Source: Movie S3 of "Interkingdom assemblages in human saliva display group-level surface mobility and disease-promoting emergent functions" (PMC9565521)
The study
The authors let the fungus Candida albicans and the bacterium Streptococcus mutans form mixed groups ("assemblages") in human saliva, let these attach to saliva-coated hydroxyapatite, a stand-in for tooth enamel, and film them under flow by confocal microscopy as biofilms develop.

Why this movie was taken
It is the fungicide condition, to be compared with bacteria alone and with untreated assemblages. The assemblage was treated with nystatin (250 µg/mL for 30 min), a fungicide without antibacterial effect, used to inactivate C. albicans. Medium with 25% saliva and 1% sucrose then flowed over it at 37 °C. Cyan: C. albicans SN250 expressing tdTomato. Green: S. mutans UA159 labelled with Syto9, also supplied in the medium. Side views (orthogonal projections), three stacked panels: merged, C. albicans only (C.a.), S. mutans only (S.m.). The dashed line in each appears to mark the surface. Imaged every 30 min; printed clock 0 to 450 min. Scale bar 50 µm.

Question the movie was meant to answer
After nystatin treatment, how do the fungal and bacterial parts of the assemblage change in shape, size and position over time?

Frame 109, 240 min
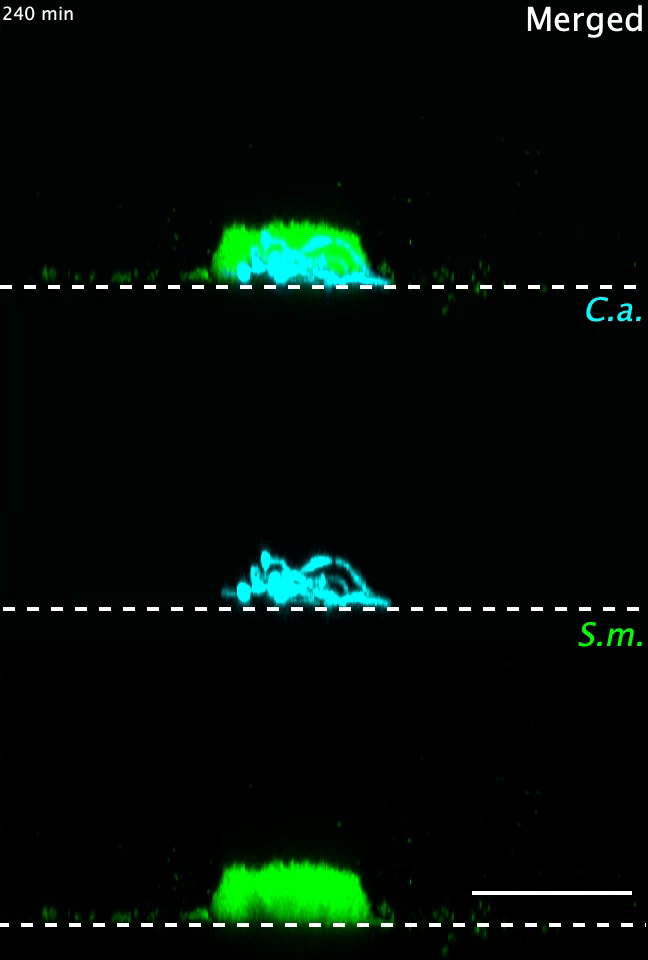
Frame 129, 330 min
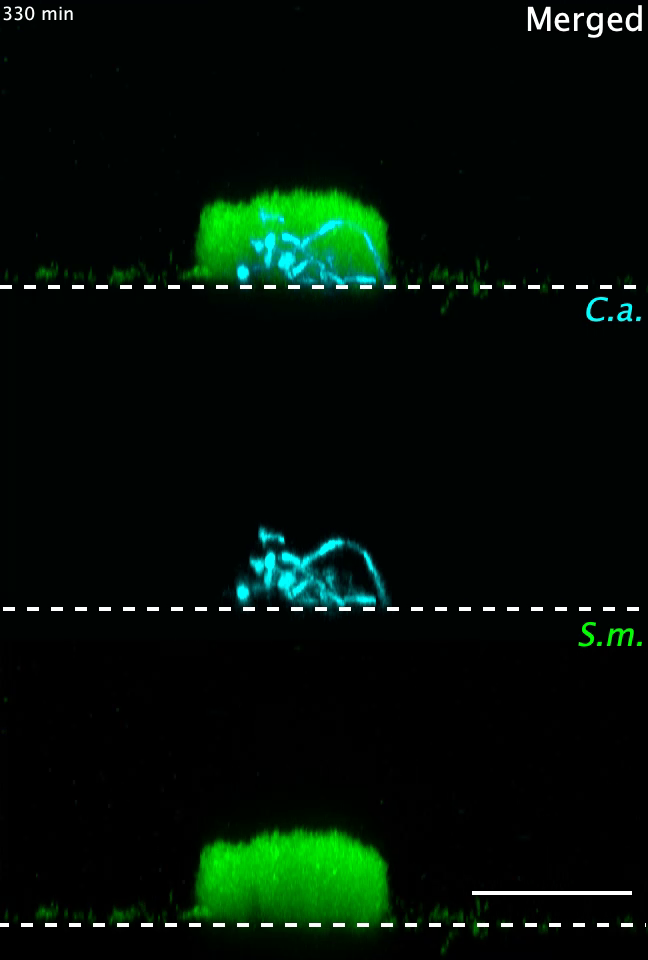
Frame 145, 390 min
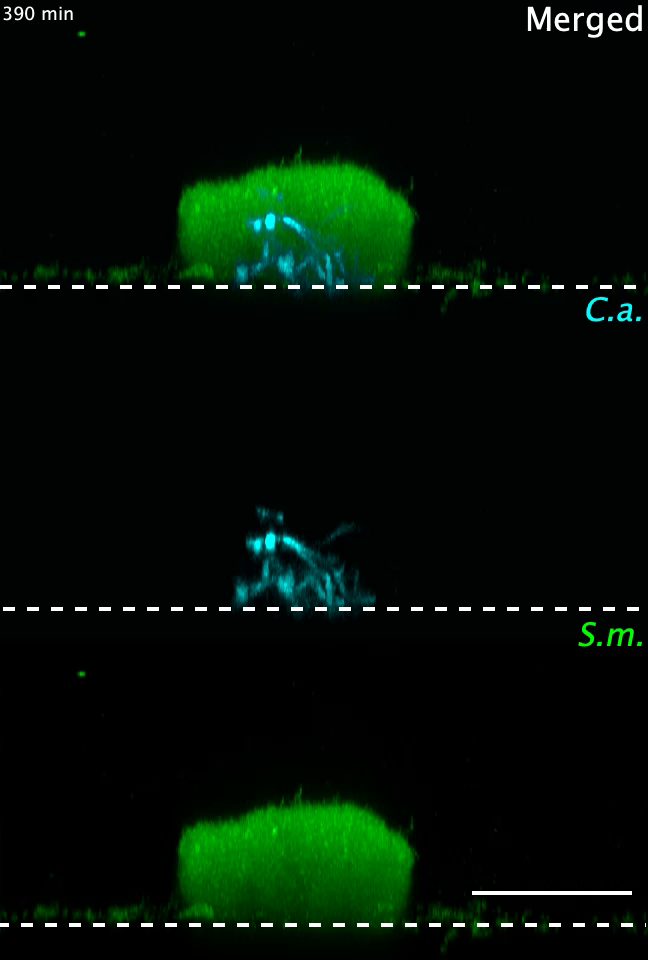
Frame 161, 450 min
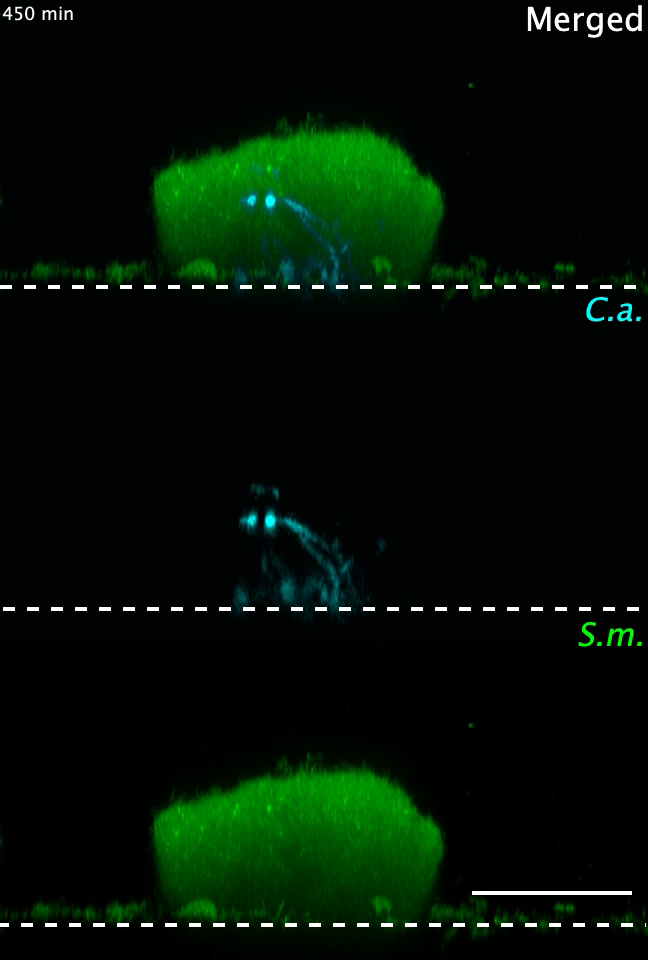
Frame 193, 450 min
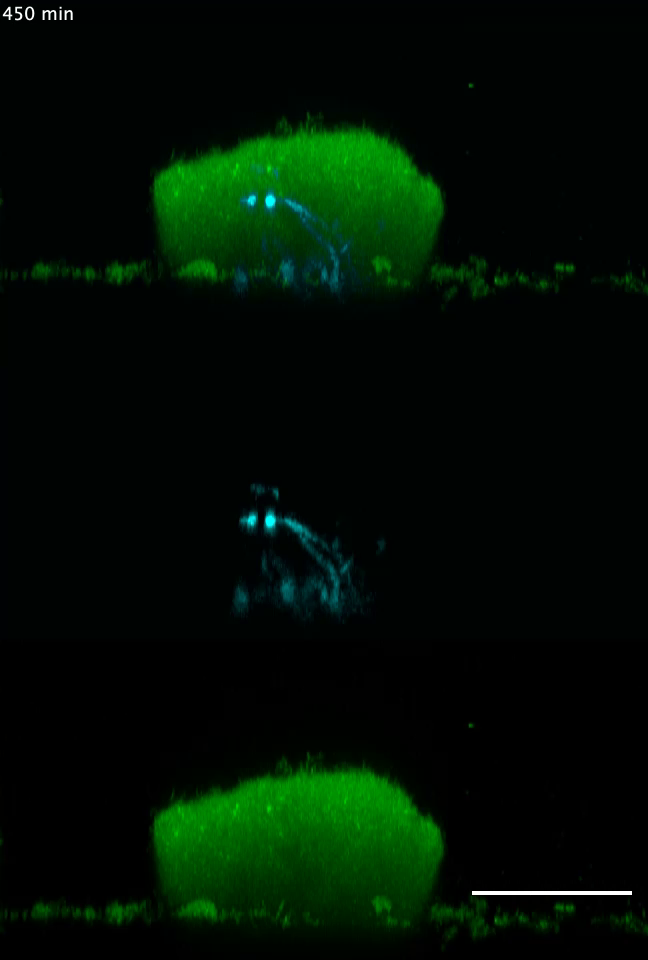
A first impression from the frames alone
In one 30-min interval the fungal arch nearly vanishes while a long forked filament becomes prominent. At 360 min the arch still spans from the mid-height cells to a foot on the surface. At 390 min only a faint raised strand remains and the foot has gone, while a forked filament of about 25 µm runs from near the same mid-height cells down to the base, where only short pieces were clear before. The basal cell and the mid-height pair keep their expected positions, so a lateral shift of the whole field does not explain it. If new, the filament would have grown at about 50 µm per hour, too fast for C. albicans hyphae. The simplest reading is a changed optical section or projection depth. A biological alternative is that the arch broke or lost its surface attachment under bacterial pushing and relaxed into another orientation, or that a compartment ruptured and lost its tdTomato. The remaining fungal signal also looks somewhat brighter at 390 than at 360 min, which favours a change in section or display. This interval limits how firmly 'no new hyphae' can be claimed.

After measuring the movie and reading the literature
A fungal arch fades, unmasking an older filament
In one treated cell group, one fungal arch loses almost all its visible fluorescence between 360 and 390 minutes, while the filament that seems to appear beside it probably was already there, hidden in a crowded, overexposed side view.

What cannot be tested comes first: there are no raw stacks and no death or wall stain, and this is one arch in one nystatin movie. The cause of its loss therefore stays open.

In this treated group the bacteria swell around a fungal scaffold and lift its upper cells. The first reader saw an arched hypha vanish between 360 and 390 min as a long forked filament appeared.

The vanishing is real. It falls at frame 145, the ordinary step to the next time point. The left arm drops from 203 to 44 and the right leg from 160 to 4, more than the other eight measured structures. The crown was already dim at 360.

The appearance is probably an unmasking. The main branch was traced at 390 and scaled to the rise of neighbouring cells. The same path already carries signal along its whole length at 330 and 360, more than at 390 (medians 179, 143, 131). The measure detects absence: on the arch path it falls from 83% to 5%. Of 400 rotated, mirrored or shifted paths, 1.75% look as filled and ridge-like at 360 and 0.75% at 330. Against this, fill alone is matched by 20% of such paths at 330, and the second branch could not be resolved at 360. I claim an earlier origin for the main branch only. That removes the puzzle of 50 µm per hour for this branch.

The fungus does not brighten: its total falls 26% against a constant background. Landmarks hold their positions and the core stretches as in neighbouring intervals, so a global change of section or contrast is unlikely, although the wider-field match is slightly the lowest of the series.

The arch's faint remnant keeps rising on its old course, and very weak specks lie where the leg should be. Its arm keeps its width while dimming. I infer loss of its own fluorescence (about 55%). The main rival is exit from a cropped volume (about 35%): the leg goes abruptly, a dim blob shows nearby at 450, and the Methods mention cropping. Untreated Movie S2 also loses a loop in one interval, amid growth, which argues against a nystatin-specific effect. Movie S1 has no fungus.

The paper does not show or discuss this. The nearest opened paper, PMC13232526, reports membrane failure confined to single hyphal compartments, in a mutant and by dye entry. Nothing new is established. The value is a caution: crowded, saturated side projections hide filaments and delay the visible onset of fading.

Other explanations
1. Arch leaves the displayed volume in y: about 35%. For: biostructures were drift-corrected and cropped for analysis (that the movie was cropped is inferred); the mass stretches about 13% per interval; abrupt leg loss; blob at 450. Against: arm width unchanged while dimming; other arms fade too. Needs raw stacks.
2. Global change of section, stage or gain: about 3%. Against: mid cell x 269.9 to 270.0, basal cell 242.0 to 241.9, background 2, core stretch correlation 0.893 against 0.896 and 0.88 in neighbouring intervals. For, weakly: the wider-field correlation is the lowest of the six intervals (0.829), as expected also if the arch base alone is lost.
3. Arch broke or detached and swung to become the forked filament: about 5%. Against: main branch and arch coexist at 360; remnant stays on course. For: the second branch, not resolved at 360, could in principle include arch material.
4. New 25 µm main branch in 30 min: about 2%. Against: path filled at 330-360, and it fades afterwards.
5. Spliced or duplicated frames: rejected.

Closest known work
PMC13232526 (passages opened): nearest for mechanism. About one third of pef1 mutant C. albicans filaments take up propidium iodide, mainly in apical compartments while subapical ones stay negative; polyenes relocate GFP-Pef1. Same: membrane failure can be confined to one hyphal compartment. Differs: mutant in serum, dye entry rather than tdTomato loss, no bacteria.
PMC9565521 (source, opened): same drug and assemblages, uneven Toto-3 entry within 20 min. Differs: no tdTomato loss hours later.
PMC3235109 (passages opened): amphotericin B over 6-48 h deforms and perforates C. albicans; SEM/AFM, no live fluorescence.
PMC10866020 (passages opened): time-lapse of fluorescent C. albicans with S. aureus; no antifungal, no filament loss in the passages read.
PMC9854944 (search abstract only): polyenes form pores.
Left as new: nothing established; at most an untested hint of late, uneven marker loss in one assemblage.

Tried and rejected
Gain or background jump: none. Landmark jump: none. Stretch registration: core ordinary, wider field slightly lowest at 360-390. Straight vertical edges as crop marks (basal block about 45 to 7 in one pixel near column 375): undecided, since septa with axial blur could give them. Following the second fork branch back to 360: failed. Fill alone as proof of identity at 330: too weak (20% of null paths). The fixed arch path at later times does not follow the arch, so remnants were traced separately.

